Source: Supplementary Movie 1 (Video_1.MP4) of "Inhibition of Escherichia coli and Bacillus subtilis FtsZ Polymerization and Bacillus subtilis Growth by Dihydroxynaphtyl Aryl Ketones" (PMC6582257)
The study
The authors test synthetic dihydroxynaphthyl aryl ketones (dNAKs) on the bacterial cell division protein FtsZ, using purified FtsZ from Escherichia coli and Bacillus subtilis, and on bacterial cultures. One compound, dNAK 4, was chosen for further study.

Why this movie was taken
To watch individual living cells before, during and after exposure to dNAK 4. Bacillus subtilis cells from an exponential-phase culture were loaded in a CellASIC ONIX2 microfluidic microchamber at 37°C, with continuous perfusion of medium, on a Lionheart FX automated microscope. Single greyscale view; no fluorescent marker is mentioned, and the exact optical mode is not stated in the text available. Perfusion scheme on the opening title card, which overlies the image: 0-4 h LB medium alone; 4-12 h LB + 32 µM dNAK 4; 12-20 h LB alone. One picture every 10 min is stated. The printed clock (h:min:s) runs from 0:05:00 to 20:05:20. A scale bar is at bottom right; its value is not legible here.

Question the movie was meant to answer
How do growth, division and shape of B. subtilis cells compare across the three perfusion periods?

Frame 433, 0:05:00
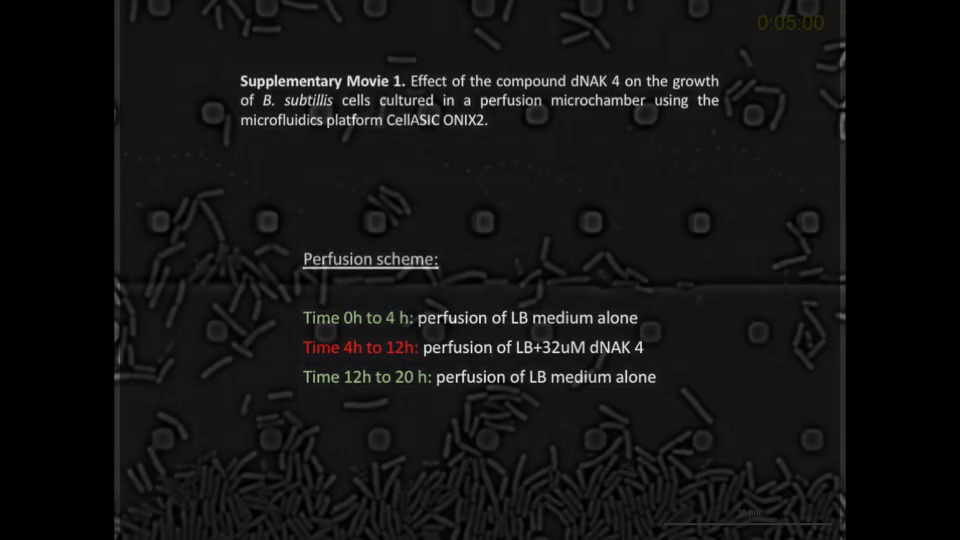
These *Bacillus subtilis* cells are rods that grow by inserting new peptidoglycan along their side walls, guided by MreB and its partners, and divide by building a septum at midcell. Septation depends on FtsZ, a tubulin-like GTPase whose filaments form the Z ring, recruit the division machinery and organise septal wall synthesis. From other work, *B. subtilis* in rich medium at 37°C doubles roughly every 20 to 30 minutes, and daughters often stay joined until autolysins cut the shared wall.

The experiment asks what dNAK 4 does to this cycle, and whether its effect washes out. If it blocks only FtsZ, cells should keep elongating without dividing and become filaments; arrested elongation, swelling or lysis would point to broader damage. No marker reports FtsZ here, so its state can only be inferred from cell shape.

Now, five minutes into LB alone, the population looks like a normal dividing culture. Most cells are short, straight rods of even width, and several lie end to end at an angle, as expected of recent sisters still joined at their poles. Cells are dense along one side of the chamber and sparse among the square support pillars, leaving room to grow. A single frame cannot yet show their growth rate.

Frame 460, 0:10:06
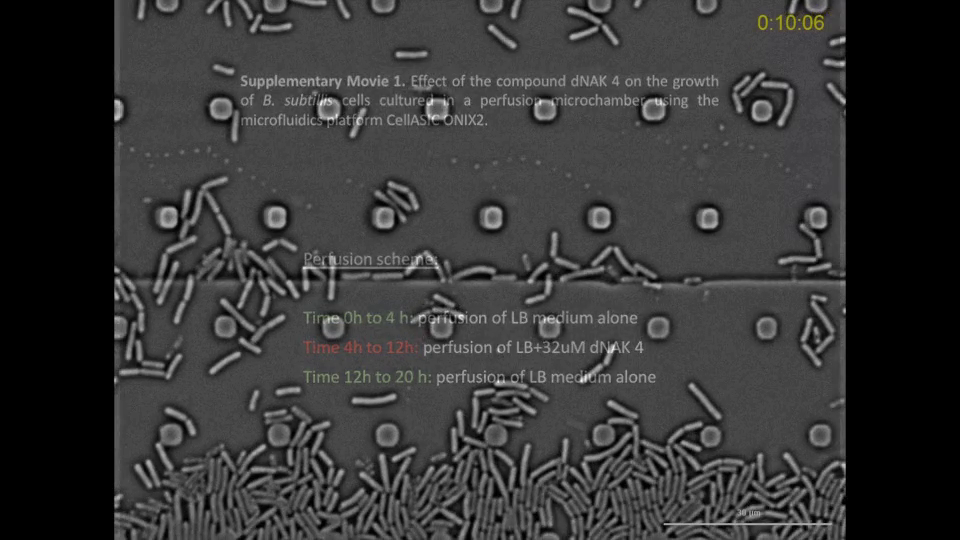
Growth is only just detectable over these five minutes of LB alone. Sister pairs keep the same angled joints and most isolated rods between the pillars stay where they were. At a doubling time of 20 to 30 minutes, each rod should have lengthened by roughly 12 to 19%. One free rod between the upper pillars lengthens by about a tenth, from roughly 6.4 to 7.0 µm, which suggests that at least some cells are growing close to that pace. The fading title card makes the measurement rough, so others may be growing more slowly or still be recovering from loading.

Several rods now show a faint notch or break near the middle, including those in the chain beside a pillar, consistent with septa or recently completed divisions. These marks become clear as the title card fades, so I would not count them as new divisions. Most rods hold their place against the flow, so individual cells can be followed, but not all do: one short rod has gone and another has arrived, probably carried by the medium.

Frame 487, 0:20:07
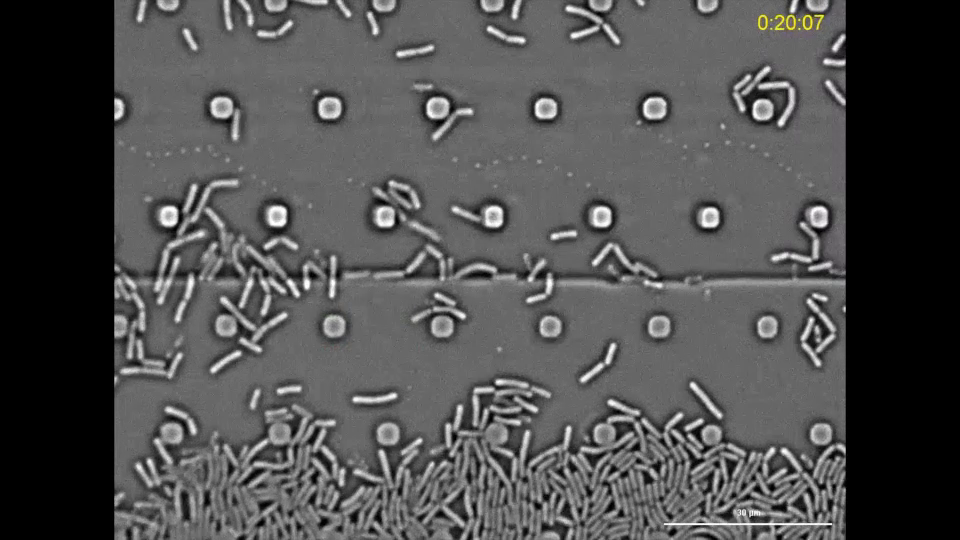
The cells now give clear signs of growth and division in LB alone. Two isolated rods between the upper pillars have lengthened by a little over a fifth in ten minutes, from about 6.4 to 7.9 µm and from about 7.1 to 8.5 µm. That corresponds to a doubling time near 35 minutes, not far from rich-medium growth. Both now show a midcell break, and one bends there, as expected when a septum splits the cytoplasm and the daughters pivot on their shared wall. FtsZ is therefore probably working normally in them. Other rods, including a long one above the dense mass, have not measurably lengthened, so fast-growing and stalled cells sit side by side in the same medium.

Some cells leave and others arrive. One rod detaches from a two-rod chain, another briefly sits beside a neighbour, and a bent pair lodges against a pillar. Flow probably carries loosely held cells, though swimming is possible. Cell number here therefore mixes division with transport, so growth is best judged from cells that stay put.

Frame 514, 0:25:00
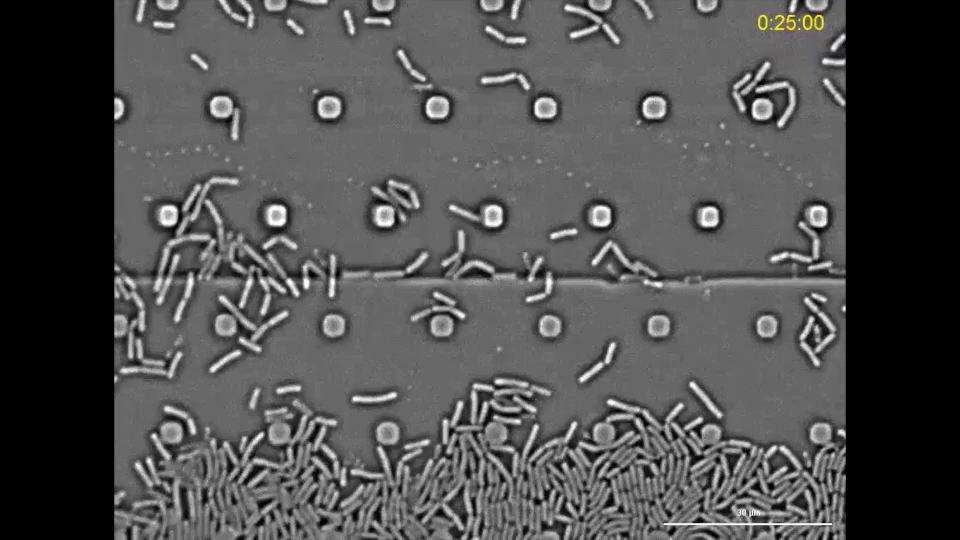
One of the growing rods completes its division in LB alone. The rod between the upper pillars that had bent at a midcell break now reads as two separate cells of about 3.9 and 4.3 µm, still meeting at an angle. Septation and constriction have thus followed elongation within about a quarter of an hour, as expected of working FtsZ.

Many anchored cells change little over the same five minutes. The long rod above the dense mass, the single rod near the channel step and the angled pair beyond it lengthen by a few percent at most, where a 20 to 30 minute doubling time would predict about 12 to 19%. They are growing more slowly than their neighbours or not at all, though edge blur limits the measurement over so short a time.

The bent pair that had lodged against a pillar is gone, so its attachment was temporary. A similar pair now sits nearby and may be the same one. In the dense mass, rods tilt and shift, and several gaps along its edge fill in. Growing neighbours pushing on one another could do this, but so could cells packed in by flow. Cells remain straight and even in width, with no sign of filamentation or lysis before the drug.

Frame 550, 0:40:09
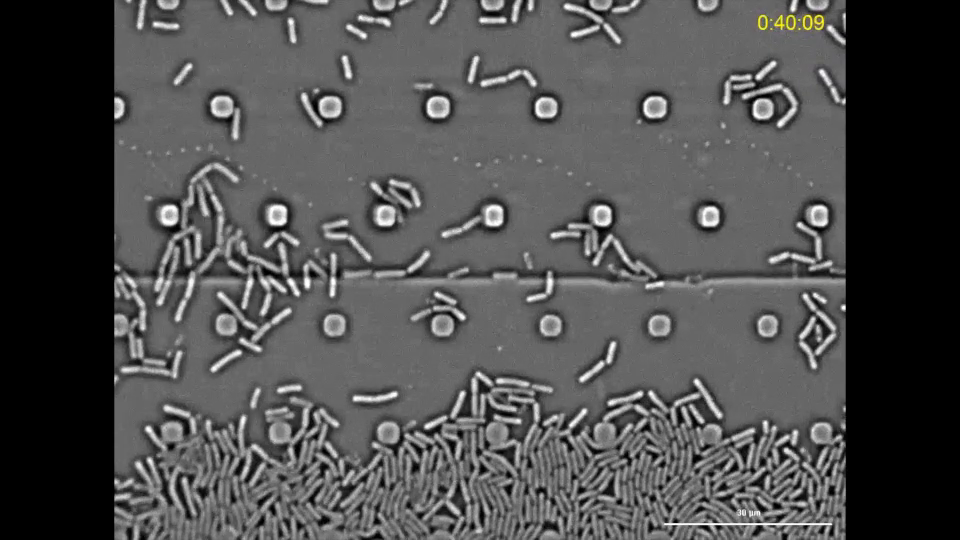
The cells behave as two groups in LB alone: some grow, while many anchored ones barely do. Over 15 minutes, a 20 to 30 minute doubling time would lengthen each rod by about 41 to 68%, yet the long rod above the dense mass and the angled pair near it are almost unchanged. That gap is too large for edge blur to hide. Since free rods nearby lengthened quickly only minutes earlier, stalled or damaged individuals seem likelier than a medium that cannot support growth.

Growth continues elsewhere. The bent chain between the upper pillars lengthens modestly, and a rod below the channel step extends slightly while a midcell break sharpens, consistent with FtsZ-dependent septation.

Outside the mass, cell number rises mainly through arrivals: several rods collect at a pillar and a trio appears abruptly above the step, while another cluster there disappears. The dense mass behaves differently. Its own rods slide outward together at about 5 µm per hour, and those deeper in move faster than those at the edge, so open notches close. Cells growing behind them would give such a steady push, which fits this better than loose cells settling at the front. Cells remain rod-shaped, without filamentation or obvious lysis.

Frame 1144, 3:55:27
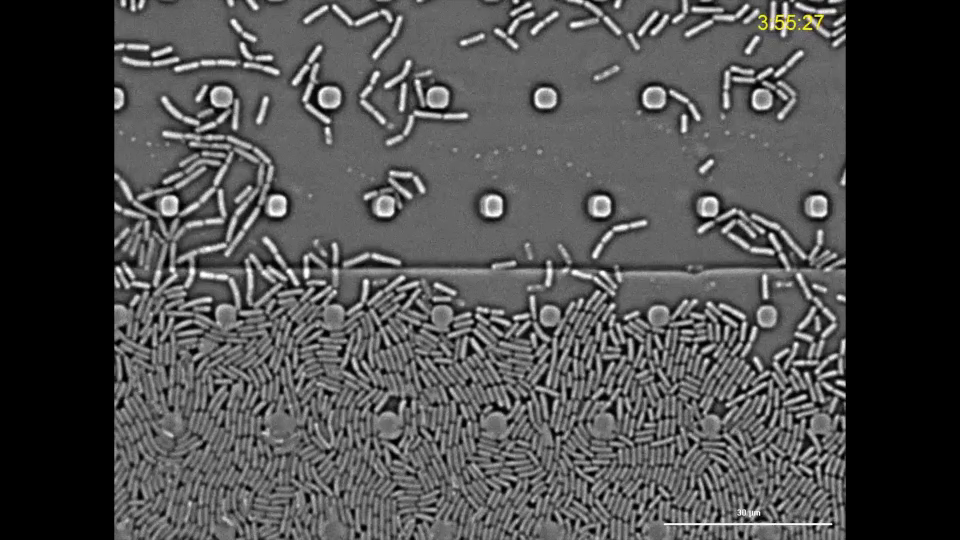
The population grows in LB alone, but it slows markedly before any drug is due. The dense mass more than doubles its area, advancing a full pillar row, and it does so by its own rods sliding outward as a coherent sheet. From about one hour, rods nearer the front move faster than those behind, so the sheet stretches as well as being pushed. Elongation and division inside the mass and out of view behind it explain this better than cells carried in by flow. The outward speed falls from about 5 µm per hour between one and two hours to about 0.6 in the last half hour, a sign that crowded cells are running short of nutrients, oxygen or room.

Among rods and chains that stay put between the pillars, the outcome is split. By about 3:30, roughly a third are still lengthening, typically near 0.2 per hour, a doubling time of around three and a half hours. Others, including the bent pair at the channel step, keep the same length throughout. Fast growers tend to move and drop out of this comparison. The tangle also stays busy, feeding linked cells forward and bowing into an arch beside a pillar.

Cells in chains remain short, with clear breaks between sisters, and I see no filamentation or obvious lysis. The culture entering dNAK 4 is thus a mixture of slowing, growing cells and cells that have already stopped.

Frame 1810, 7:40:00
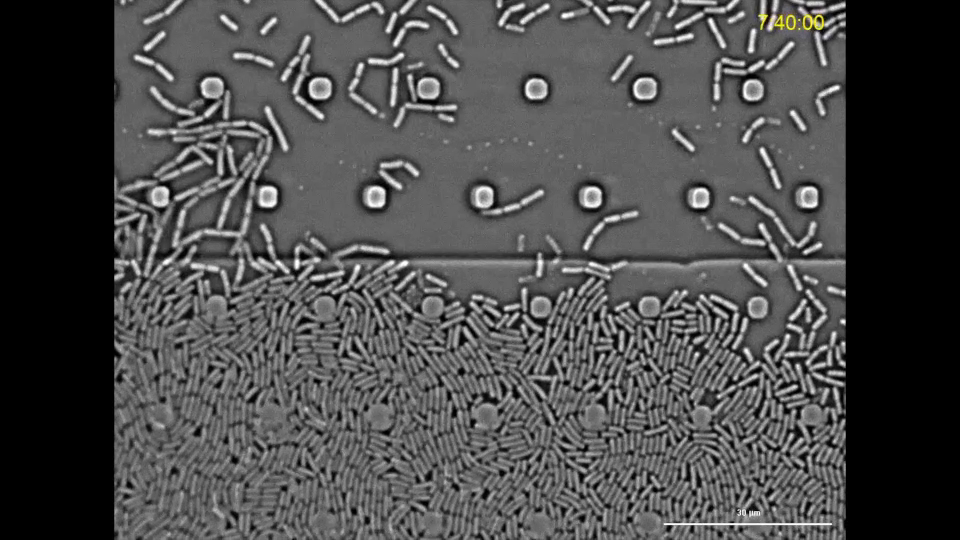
Growth has stopped throughout the field during the first hours of scheduled dNAK 4 exposure. Rods and chains between the pillars that were lengthening at about 0.2 per hour around 4:00 slow from roughly 4:30 and reach a plateau by 6:00 to 7:00. One chain goes from 5.2 µm at 4:00 to 5.7 at 4:30 and 6.1 by 5:30, then no further. Between 6:00 and 7:00 none of some forty tracked objects still grows appreciably. The dense mass creeps outward until about 4:30 and then stands still, and the restless tangle freezes by about 6:00. The mass was already decelerating before the drug, but the near-simultaneous halt of the remaining growers after 4:00 fits an effect of dNAK 4. Continued depletion could contribute.

The growers do not stretch into filaments before they halt. Some show a midcell break sharpening soon after 4:00, so septation appears to continue for a while, and elongation ends along with it. If FtsZ alone were blocked, growth would be expected to go on without division; known FtsZ inhibitors give long undivided *B. subtilis* cells (PMC5045927). The arched trio between the pillars and other cells that had stalled in LB remain uninformative.

A few rods and chains still come and go with the flow. One newly arrived rod is about twice its neighbours' length without an obvious septum, and could be an undivided rod or an unresolved pair. A few pale rods sit at the step, as they did before the drug, perhaps dead or out of focus.

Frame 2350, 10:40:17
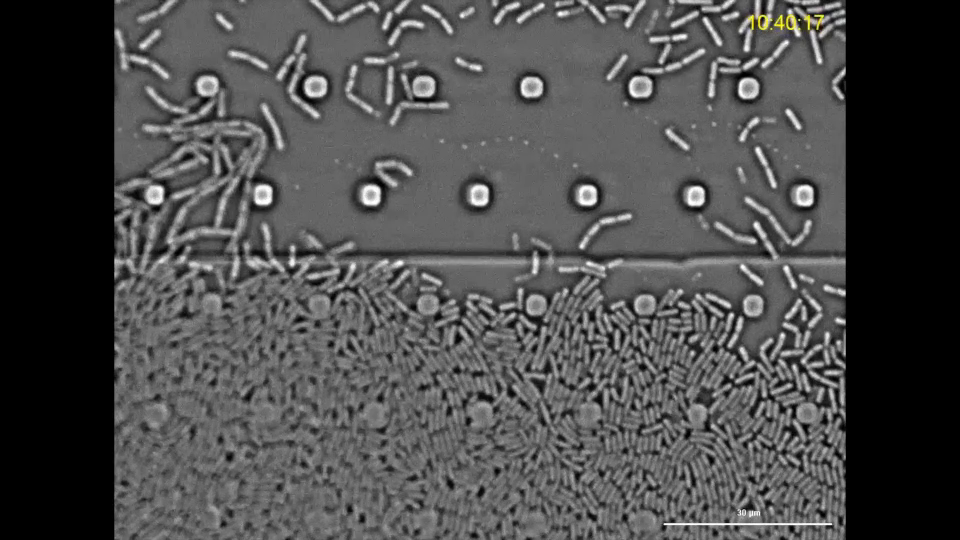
The population stays fully arrested about 6 h 40 min into scheduled dNAK 4. The packed rods keep their positions to within a fraction of a cell width, the front of the dense mass sits where it was three hours ago, and no tracked rod between the pillars lengthens; many shorten very slightly, by about 1% per hour. The hairpin beside its pillar, the arched chain near the step and the isolated straight rod by the tangle keep their lengths and joints. Chains that were growing as the drug period began are as still as those that had stalled earlier. Filaments are absent, and with elongation stopped they could not form whether or not FtsZ works.

Exchange with the flow removes cells as well as adding them: a chain leaves its pillar, part of the chain on the step disappears, and a short rod arrives between the upper pillars.

Rods in one side of the mass lose contrast and their gaps blur. Stacking, or loss of cell content through lysis, could do this, but pillars there blur too and sharpness fluctuates, so focus probably contributes strongly. A few pale rods persist at the step, possibly dead, without clear evidence of widespread lysis.

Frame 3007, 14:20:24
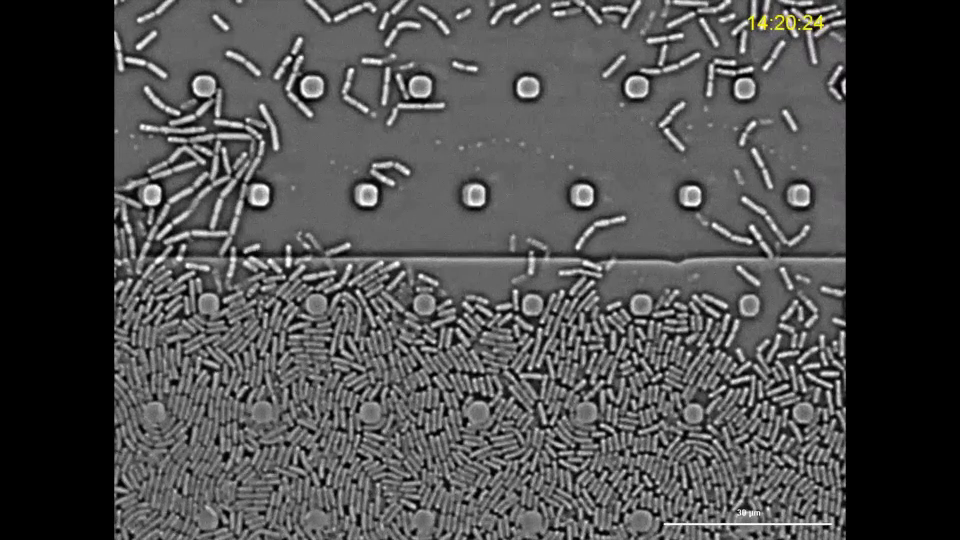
The population stays arrested after the scheduled washout. About 2 h 20 min back in LB would allow roughly 5 to 7 doublings, yet the hairpin, the arched chain and the pillar-held rods keep their lengths and joints, and the front of the dense mass has not advanced. Some of these cells were still lengthening when dNAK 4 was due and have not resumed, so their arrest outlasts the scheduled exposure so far. Retained compound, slow exchange, lasting damage or a long lag could each hold them back; cells that had stalled in LB beforehand say nothing about it.

The packed rods now seem to draw back from one another. From about 11:30, dark gaps open at the rod ends in several rows, reaching close to 1 µm in places, although the rows themselves hardly move. Slight shrinkage of the cells, perhaps from lost turgor or cell content, is a plausible reading. Sharper focus exaggerates the gaps, but the progressive displacement of some rod ends suggests they are partly real.

One rod appears beside the formerly isolated rod within the last five minutes, making an angled pair. That is too fast for division, so it was probably carried in.

With sharper focus, the mass resolves into short, even-width rods, so the contrast loss I thought might be lysis at 10:40 was mainly defocus. Pale rods, possibly dead, persist at the step. I see no filaments or widespread lysis.

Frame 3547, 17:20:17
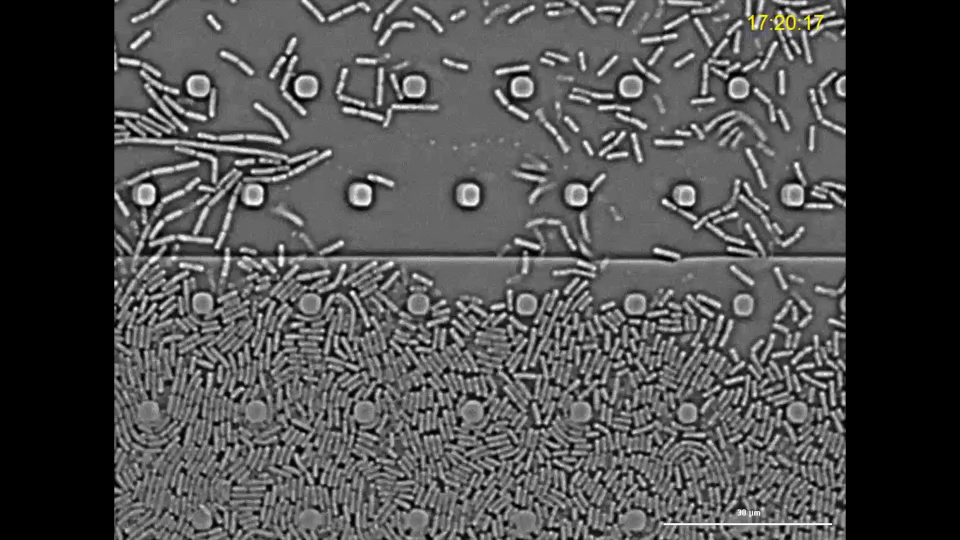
Part of the population is now probably growing again, after a long delay. Stillness in the tangle breaks at about 15:15, more than three hours after the scheduled return to LB, as new rods and linked cells enter from the edge, and activity climbs steeply from about 16:45. Over the last half hour or so, a long chain and its neighbours push steadily into view. They align as a bundle, and the curved chain at its front swings outward and straightens. Elongation and division among linked cells out of view would produce such a push, but flow dragging chains inward could too. Few breaks show along the longest strand, so it could be an undivided filament or a chain with unresolved septa.

Loose rods also gather between the upper pillars, many within minutes and some blurred by motion or defocus. They must mostly be arrivals, perhaps offspring of cells growing elsewhere. The hairpin loses members and the arched chain departs.

The dense mass has not moved, and none of the anchored rods that could be followed from the drug period has measurably resumed growth, including chains that were growing when dNAK 4 was due. The moving cells come from outside the view, where their exposure and history are unknown. Recovery is therefore uneven, and it cannot yet be credited to these arrested cells escaping the drug.

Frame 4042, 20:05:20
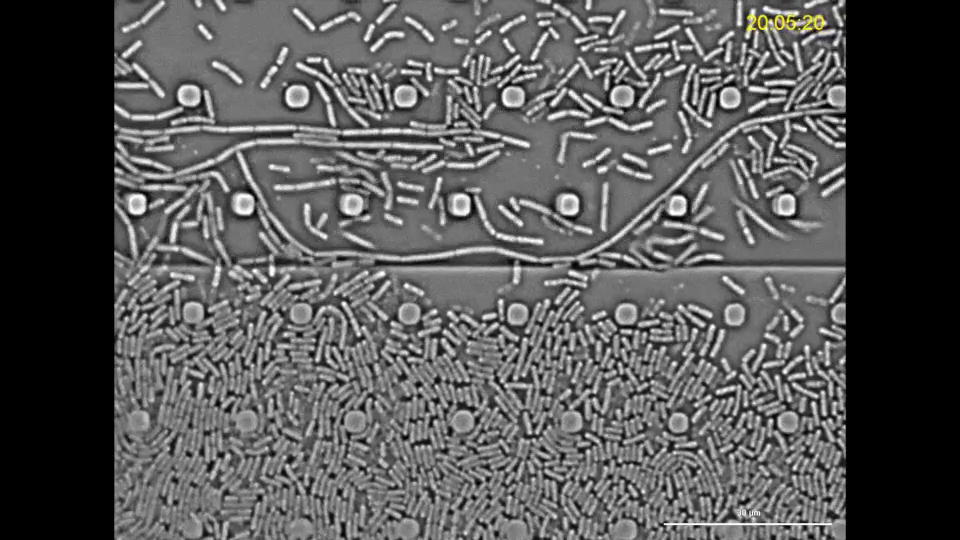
Linked cells are probably growing and dividing as chains in the last scheduled LB period. Strands from the tangle now cross the chamber, one more than 100 µm long, with breaks at fairly regular intervals along much of their length. This favours repeated FtsZ-dependent septation with delayed daughter separation, so the long strand I earlier thought might be an undivided filament was more likely a chain. In other work, motility-off *B. subtilis* chains because autolysin expression is low.

Over the last 40 minutes, a small packet wedged between two strands advances steadily and may lengthen slightly, while the lower chain gains slack and buckles onto the channel step. Steady pushing from elongating cells fits this better than tension from flow, though chain fed in from out of view could contribute.

Loose rods come and go within minutes, mostly carried by flow, while the packed rods of the dense mass have not shifted since the drug period. Division therefore appears possible after dNAK 4, but it is seen in cells that came from out of view, not in those watched through the arrest. Without clear drug-induced filaments, these cells do not demonstrate reversible FtsZ inhibition.

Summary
*Bacillus subtilis* elongates by inserting side-wall peptidoglycan and divides by FtsZ-dependent septation. Sisters stay linked until autolysins cut their shared wall. In LB alone, free rods first lengthened with a doubling time near 35 minutes and divided, while other rods had already stalled. The dense mass more than doubled in area, its own packed rods sliding outward together. Its speed then fell from about 5 to 0.6 µm per hour before the drug was due. After 4:00, the rods and chains still lengthening, at about 0.2 per hour, slowed from roughly 4:30 and stopped by 6:00 to 7:00. The mass halted at about 4:30 and the tangle by about 6:00. Everything then stayed arrested as short rods, without clear filaments or widespread lysis, until about 15:15. Linked cells then entered from the edge, and by 20:05 segmented chains crossed the chamber and loose rods were numerous, while the mass had not moved.

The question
The movie answers this largely for growth. In the first LB period cells grew and divided, unevenly and ever more slowly. During dNAK 4 elongation ceased altogether within about two to three hours, and cells stayed short rods. After the return to LB the arrest lasted another three hours. Activity then resumed in chains and loose cells arriving from out of view, while the mass and the anchored rods that could be followed did not regrow.

This fits growth inhibition by dNAK 4, with recovery in only part of the population. It does not show the filamentation expected if division alone were blocked, which known FtsZ inhibitors produce in *B. subtilis* (PMC5045927), so FtsZ inhibition is not demonstrated. The companion movie shows *E. coli* filling its chamber on the same perfusion schedule, including the drug hours, so the schedule itself does not stop growth, although that is another species in another chamber. Growth here had slowed before 4:00 and no drug-free *B. subtilis* chamber is shown, so depletion may contribute to the arrest and reversibility is not secure.

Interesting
1. Late growth appears as chains, some over 100 µm long by the 30 µm scale bar, with fairly regular breaks. Septation probably works while separation lags, through low autolysin expression or a motility-off state. I am fairly confident of the chains, not the cause. Membrane dye, a *hag* or *lytF* reporter, and a drug-free chamber would test it.

2. Growing cells stop without filamenting, and a few appear to sharpen a septum in the first drug hour. Elongation may be inhibited along with division, perhaps through membrane or metabolic effects. Confidence is high for the arrest and moderate for a drug cause. Membrane-potential dye, fluorescent D-amino acids and FtsZ-GFP, compared with a known FtsZ inhibitor, would separate these.

3. Chains resume out of view while the packed mass never moves again, and gaps open between the ends of its rods from about 11:30 to 15:30. Crowded cells may be starved, dead, shrunken or retaining compound; sharper focus exaggerates the gaps, and later blur prevents comparison at 20:05. Confidence is high for the uneven recovery, low to moderate for shrinkage. Viability dye and perfused fluorescent tracer would test it.

